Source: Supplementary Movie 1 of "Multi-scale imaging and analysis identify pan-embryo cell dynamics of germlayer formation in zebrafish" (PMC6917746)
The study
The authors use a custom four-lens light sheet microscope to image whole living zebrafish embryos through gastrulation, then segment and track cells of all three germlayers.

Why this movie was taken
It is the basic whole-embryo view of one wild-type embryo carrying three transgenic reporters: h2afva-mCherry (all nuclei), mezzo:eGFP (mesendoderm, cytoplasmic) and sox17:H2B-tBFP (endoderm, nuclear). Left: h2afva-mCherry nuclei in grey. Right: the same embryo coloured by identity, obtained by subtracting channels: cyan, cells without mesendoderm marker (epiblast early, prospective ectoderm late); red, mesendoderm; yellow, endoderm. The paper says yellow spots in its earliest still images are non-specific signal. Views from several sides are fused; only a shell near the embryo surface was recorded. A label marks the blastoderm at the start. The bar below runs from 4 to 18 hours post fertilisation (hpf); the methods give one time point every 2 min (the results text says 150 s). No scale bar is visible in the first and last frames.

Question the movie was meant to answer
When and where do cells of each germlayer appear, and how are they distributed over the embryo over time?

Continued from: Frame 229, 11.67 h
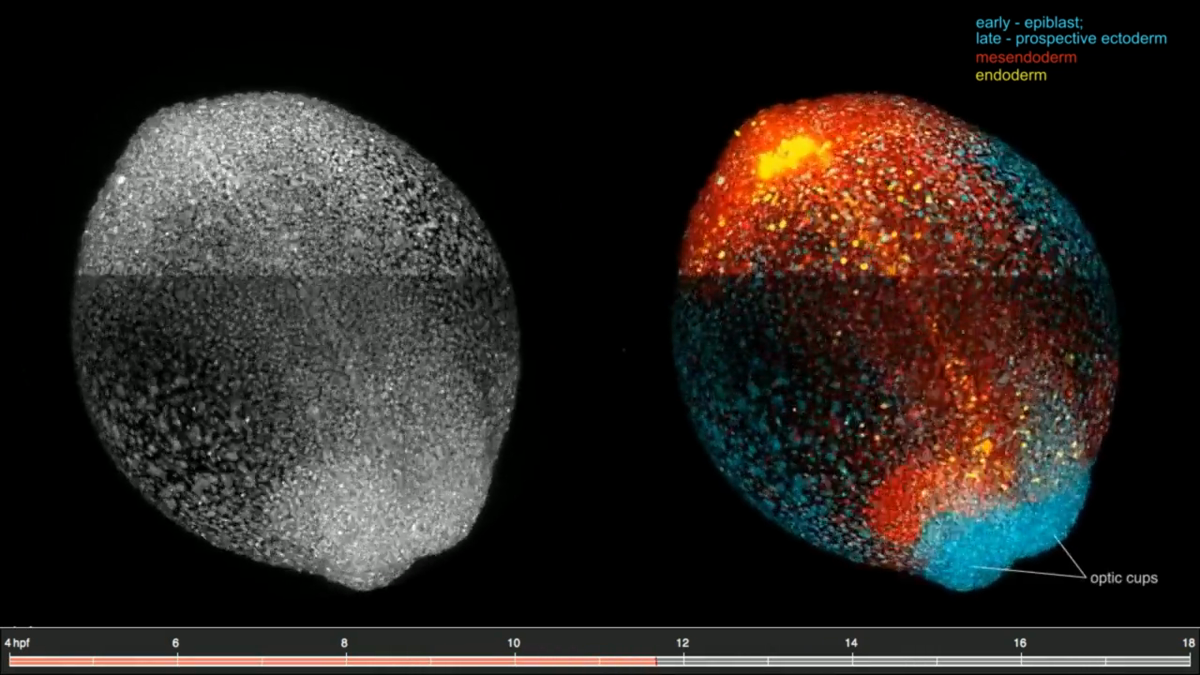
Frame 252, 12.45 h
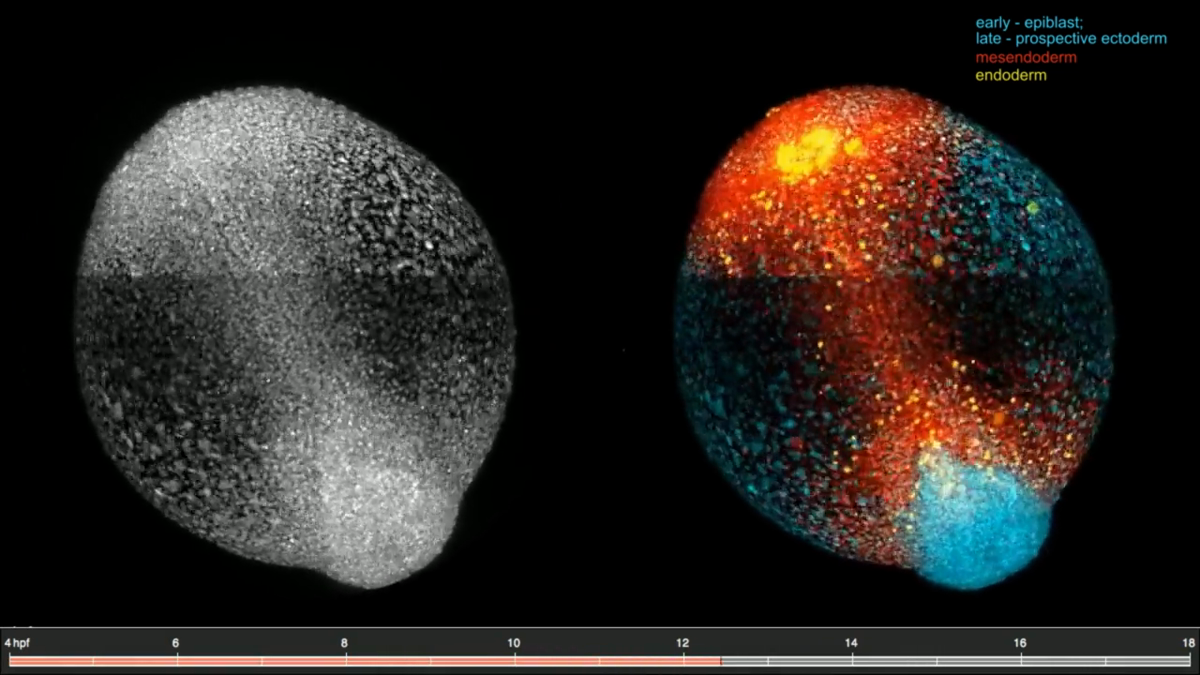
The embryo gathers its body into a narrow axis: mesendoderm now forms a distinct strip from tailbud to head. The h2afva-mCherry nuclei concentrate along the same path, and both flanks are now sparse, exposing large, well-spaced nuclei that probably belong to the enveloping and yolk syncytial layers. This fits continuing convergence. Some of the clearing may be a roll about the long axis, because the strip shifts sideways while the two optic bulges gradually overlap into one rounded lobe. The eye primordia have probably not fused.

Sox17-positive nuclei fan out more plainly behind the head, mostly after 12.2 h. The sox17 signal viewed alone already showed them spread on both sides there by 11.67 h, so the roll mainly reveals an existing field rather than a new dispersal. It resembles the broad pharyngeal endoderm seen in other work.

The mesendodermal patch beside the head loses its compact edge and looks more scattered, probably in part because the roll carries it behind the head. Its continuity with the dorsal front still favours polster, although neighbouring head mesoderm may be mixed in. The forerunner mass becomes less solid, with a separate spot beside it and the first small signal-poor flecks at its centre; a Kupffer's vesicle lumen is not yet resolved.

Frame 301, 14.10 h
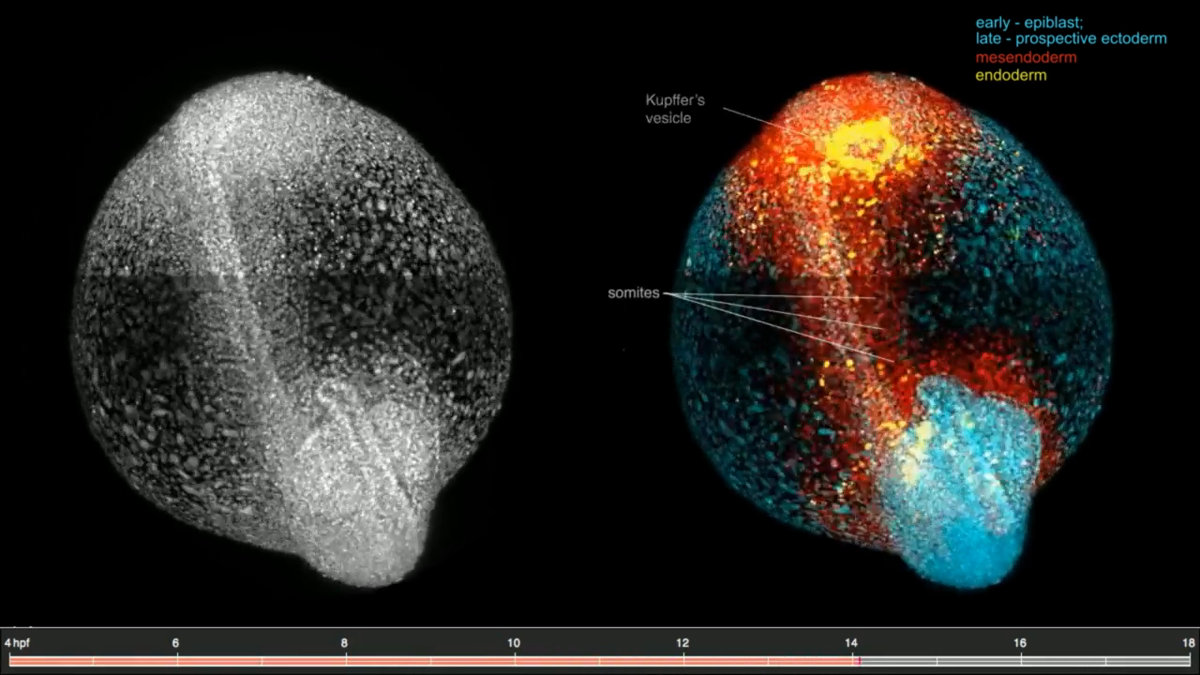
The embryo is moving from axis shaping into organ building. The forerunner mass opens from about 12.7 h into a sox17-positive ring, whose signal-poor centre widens until about 14 h and is now labelled Kupffer's vesicle. The flecks at 12.45 h were probably the start of this. In other work, forerunners form a rosette, and CFTR-dependent opening of a ciliated lumen follows by about 12 hpf (PMC10212091); its flow sets left-right asymmetry, but cilia and flow are invisible here.

Along the axis, nuclei condense into a narrow, sharp-edged cord mixing unmarked and mezzo-positive signal, probably the neural keel above axial mesoderm. Beside it, somites become discernible late in the interval, as paraxial mesoderm divides into blocks, though boundaries are faint.

The head's ectoderm grows tailward and folds, gaining distinct internal edges from about 13.3 h, consistent with optic and brain primordia separating. The neighbouring mesendoderm compacts again into a bright arc, perhaps polster with some head mesoderm. Endoderm nuclei that fanned out there draw in toward the axis and collect in brighter clusters near the midline, as in midline convergence, though some roll contributes.

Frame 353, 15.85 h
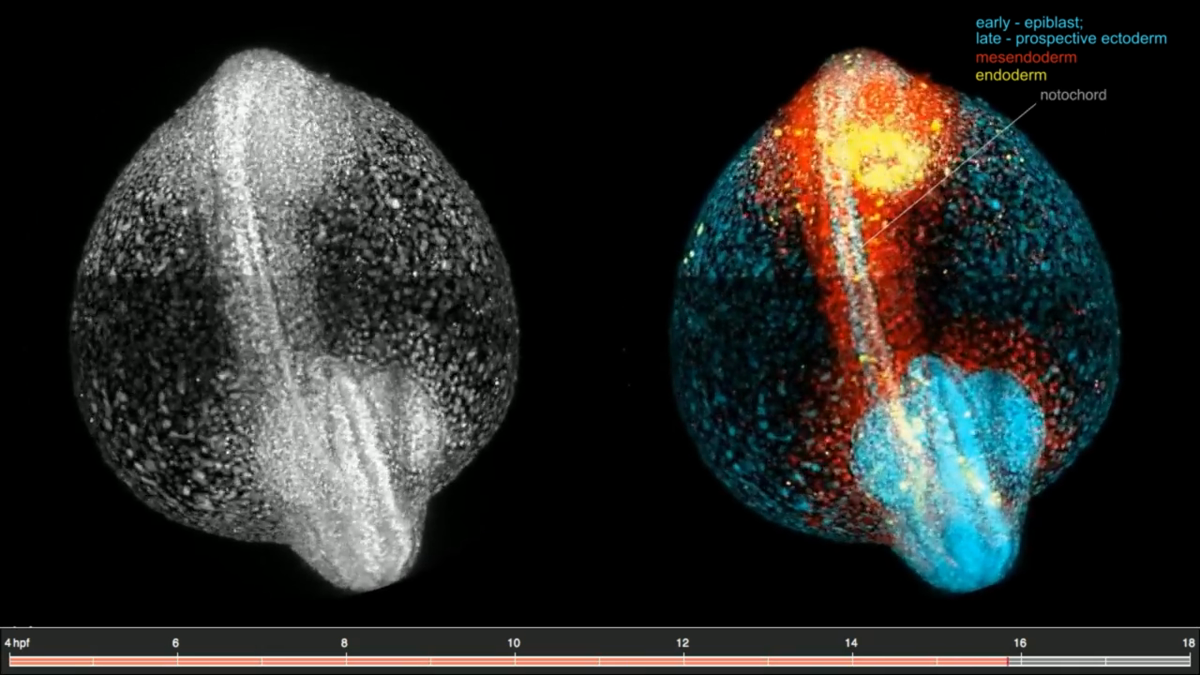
The embryo is consolidating its axis and freeing its tail. The midline cord narrows and gains crisp edges, with paired nuclear rows by 15.85 h, while mezzo-positive tissue tightens into flanking bands, probably paraxial mesoderm. The label names notochord, but the cord's many unmarked nuclei and continuity with the brain suggest neural keel or rod also lies over it. Somite boundaries remain faint.

The posterior end rises into a blunt peak, but this is the bend where the axis wraps around the yolk rather than the tail tip. The study's motion-corrected side view shows the tailbud beyond that bend, already lifting off the yolk and pointing toward the head, as expected when posterior progenitors extend the body. Kupffer's vesicle lies past the bend, in this posterior mass. Its sox17-positive wall becomes rounder and broader by about 15 h, but its signal-poor centre does not clearly enlarge, so lumen inflation is not shown.

Head ectoderm separates into lateral lobes, probably optic vesicles, around dense midline brain tissue, confirming that the eye primordia had not fused. The neighbouring mesendodermal arc thins and spreads. Endoderm nuclei leave the flanks and gather toward the midline, with a separate dense line forming in the head, so convergence explains their thinning beside the axis better than loss of reporter.

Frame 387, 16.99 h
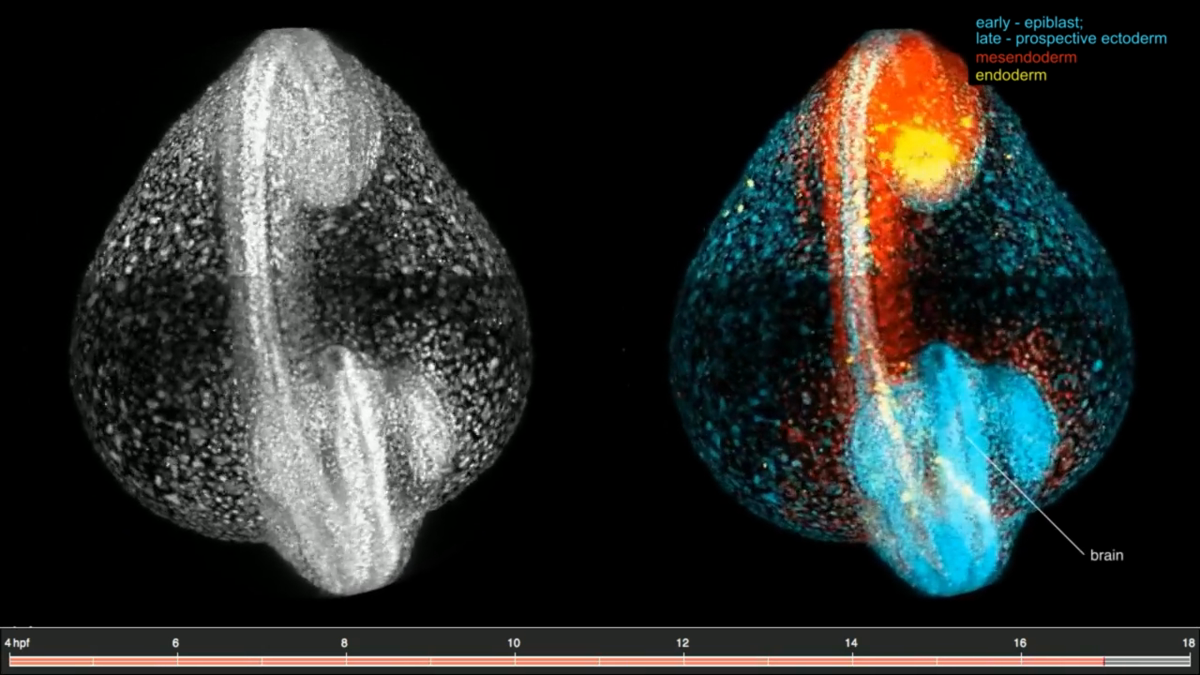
The embryo is shaping a distinct tail. The posterior mesendoderm, which blended into the yolk surface in this view at 15.85 h, becomes a rounded lobe with a sharp free edge by about 16.4 h, rimmed by unmarked nuclei that are probably covering epidermis. That edge faces the head, because the tail curls around the yolk. The yolk end tapers alongside; in other work, trunk tissue constricts the posterior yolk around this stage.

Kupffer's vesicle keeps its signal-poor centre until about 16.4 h, then loses it within about half an hour and by 16.99 h looks like an almost solid sox17-positive mass. The mass becomes only slightly smaller while more of it reaches full brightness, which favours the wall overlapping the lumen as the tail tilts over collapse. Early regression remains possible, and collapse is not shown.

Flanking mesendoderm narrows and develops a faintly scalloped texture, consistent with somites. In the head, lateral lobes stand further from the labelled brain, probably as optic vesicles separate, although a slight roll contributes.

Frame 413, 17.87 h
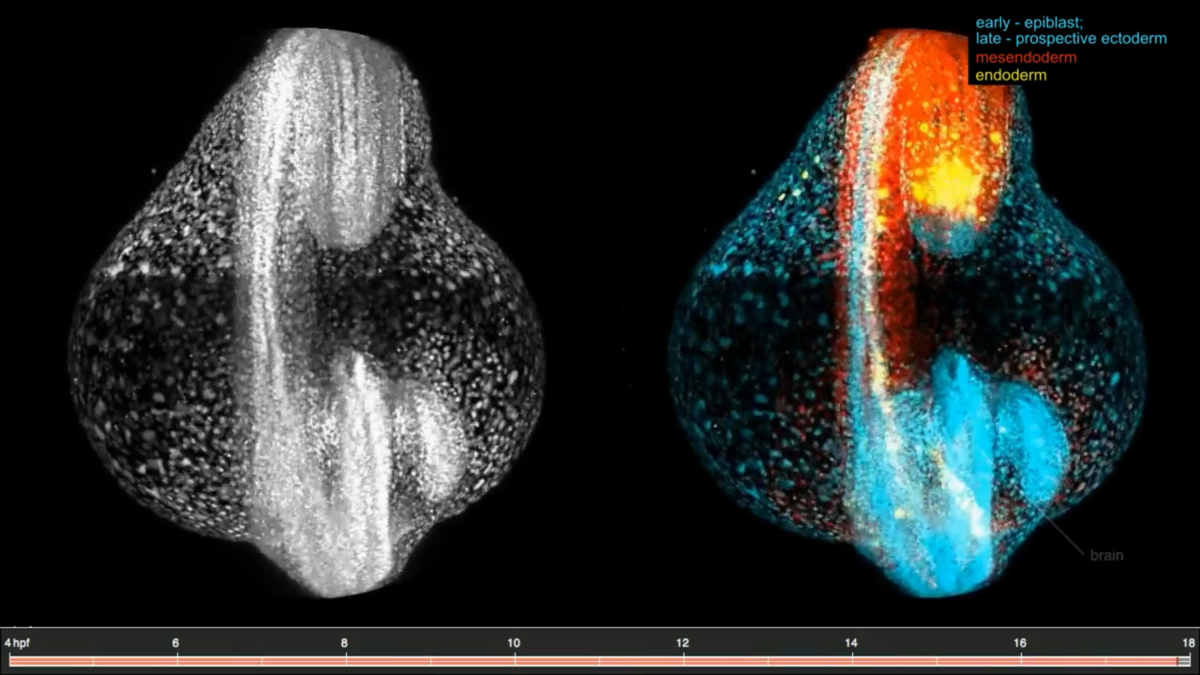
The embryo is extending its tail as the yolk narrows around it. The tail lobe advances steadily toward the head, its tip outpacing the sox17-positive Kupffer's vesicle mass, so a growing cap without mesendoderm marker lies beyond the vesicle. The cap may include epidermis and tailbud progenitors with little or diluted eGFP. In other work, such progenitors generate posterior neural tissue and mesoderm.

Nuclei within the lobe align into longitudinal rows, suggesting neural, notochord and paraxial tissues are organising, though their identities are unresolved. The yolk's flanks turn concave beside the tail, fitting the start of the yolk extension. Head and tail now approach each other over one face of the yolk while the trunk wraps over the other, so the two faces are seen superimposed.

The vesicle mass stays compact without a clear lumen; smaller sox17-positive spots lie nearby, but its breakdown is not shown. Mesendodermal cells remain scattered over the yolk around the head, where hatching gland would spread, which supports the polster interpretation without proving it.

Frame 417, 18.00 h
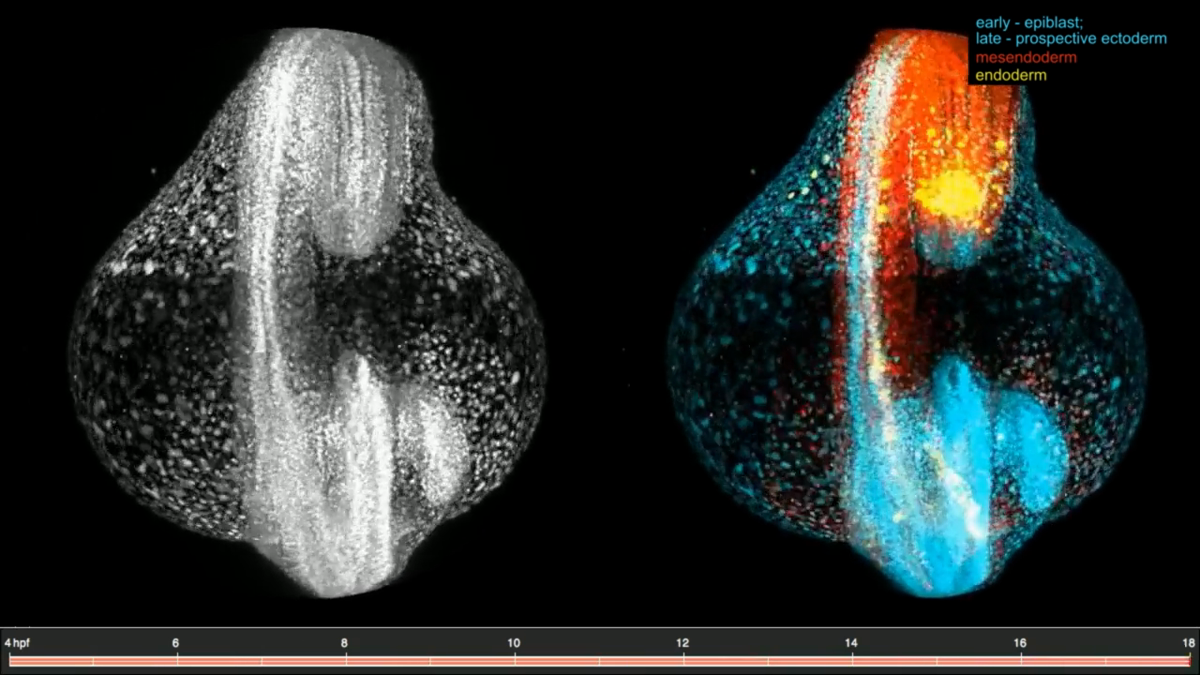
The embryo ends the movie still extending its tail, with no new germlayer event. The tail tip creeps slightly further toward the head, and the sox17-positive Kupffer's vesicle mass moves with it, so the whole posterior lobe is advancing. The head and trunk stay nearly still, which argues against a whole-embryo turn. Over these eight minutes the tip does not clearly outpace the vesicle, and no lumen is visible.

The final layout answers the movie's question. Cells without mesendoderm marker form the brain, the probable optic lobes and most of the sparse cover over the yolk, though that cover probably includes enveloping and yolk syncytial nuclei. Mezzo-positive tissue flanks the trunk and fills much of the tail; its dimmer mid-trunk stretch lies in the dim fused band, so it need not mean lost expression. Apart from the vesicle, which is forerunner-derived rather than gut endoderm, sox17 signal has drawn in to a thin, broken line along the trunk midline and a dense stripe within the head, probably prospective gut and pharyngeal endoderm. In other work, a dispersed endodermal monolayer converges during somite stages into a midline rod (PMC5450312).

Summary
The embryo turns a cap of cells on yolk into a head-to-tail axis, while Nodal signals, known from other work, select mesendoderm at the cap's margin. At 4 h essentially no cell reports mezzo. A dorsal patch switches on from about 4.3 h, and new expression extends the arc to the far margin by 5.25 h, nearly completing a ring by 6.19 h. Epiboly carries that ring vegetally until it closes near 8.9 h, while on the other face the dorsal tongue probably migrates toward the animal pole. Sox17-positive forerunners gather at the dorsal margin, condense into one mass by 9.38 h and open from about 12.7 h into a ring, Kupffer's vesicle. From about 9.4 h the embryo elongates. By 12.45 h mesendoderm narrows into a strip and the flanks thin, fitting convergence and extension, though rotation also changes the view. Unmarked ectoderm forms brain and probable optic lobes, faint somites appear, endoderm converges to the midline, and the tail lifts off the yolk around 15–16 h and extends until 18 h.

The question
The movie answers partly. Mesendoderm is clearest: it appears dorsally (4.57 h), then around the margin (5.25–6.19 h), and finally flanks the trunk and fills much of the tail (18.00 h). Ectoderm is defined by lacking marker, so early unmarked cells may be uncommitted and later ones include enveloping and yolk syncytial nuclei; head identity is convincing by 15.85 h. Endoderm is weakest: probable nuclei appear in the dorsal sheet and mesendodermal band by 7.84 h, scatter by 9.38 h, line the axis and fan out beside the head by 11.67 h, and form a midline line and a head stripe by 18.00 h. Its onset cannot be dated, because the whole endoderm channel brightens abruptly at 5.7 h, and non-specific spots and the brighter forerunners confuse it further. Reporter lag, embryo turning, the superimposed near and far faces and the dim fused band also limit onset times and cell counts.

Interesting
First, mesendoderm reporting reaches the far margin roughly 40 minutes to an hour after the dorsal patch, without visible cell migration. This could mean relayed Nodal signalling or independent, later local induction; other work supports both a margin-wide maternal input and Nodal feedback (PMC9178097). The order is fairly certain; the exact delay is blurred by the embryo's turn, and its cause is not shown. Time phospho-Smad2 around the margin, and transplant Nodal-insensitive cells as a barrier to relay.

Second, Kupffer's vesicle shows a signal-poor centre from about 12.7 to 16.4 h but looks almost solid by 16.99 h. The lumen may be hidden by its wall or the tilt, or the vesicle may be shrinking. The mass loses little area while brightening to saturation as the tail tilts, so I favour hiding, with moderate confidence. Image apical membranes and a lumen dye at high resolution from several angles.

Third, by 17.87 h the tail tip beyond the vesicle lacks mezzo signal. It could be epidermis, or progenitors that diluted or never made eGFP. The pattern is clear, the identity unknown. Stain for tbxta, sox2 and an epidermal marker, and photoconvert tip cells to trace their descendants.

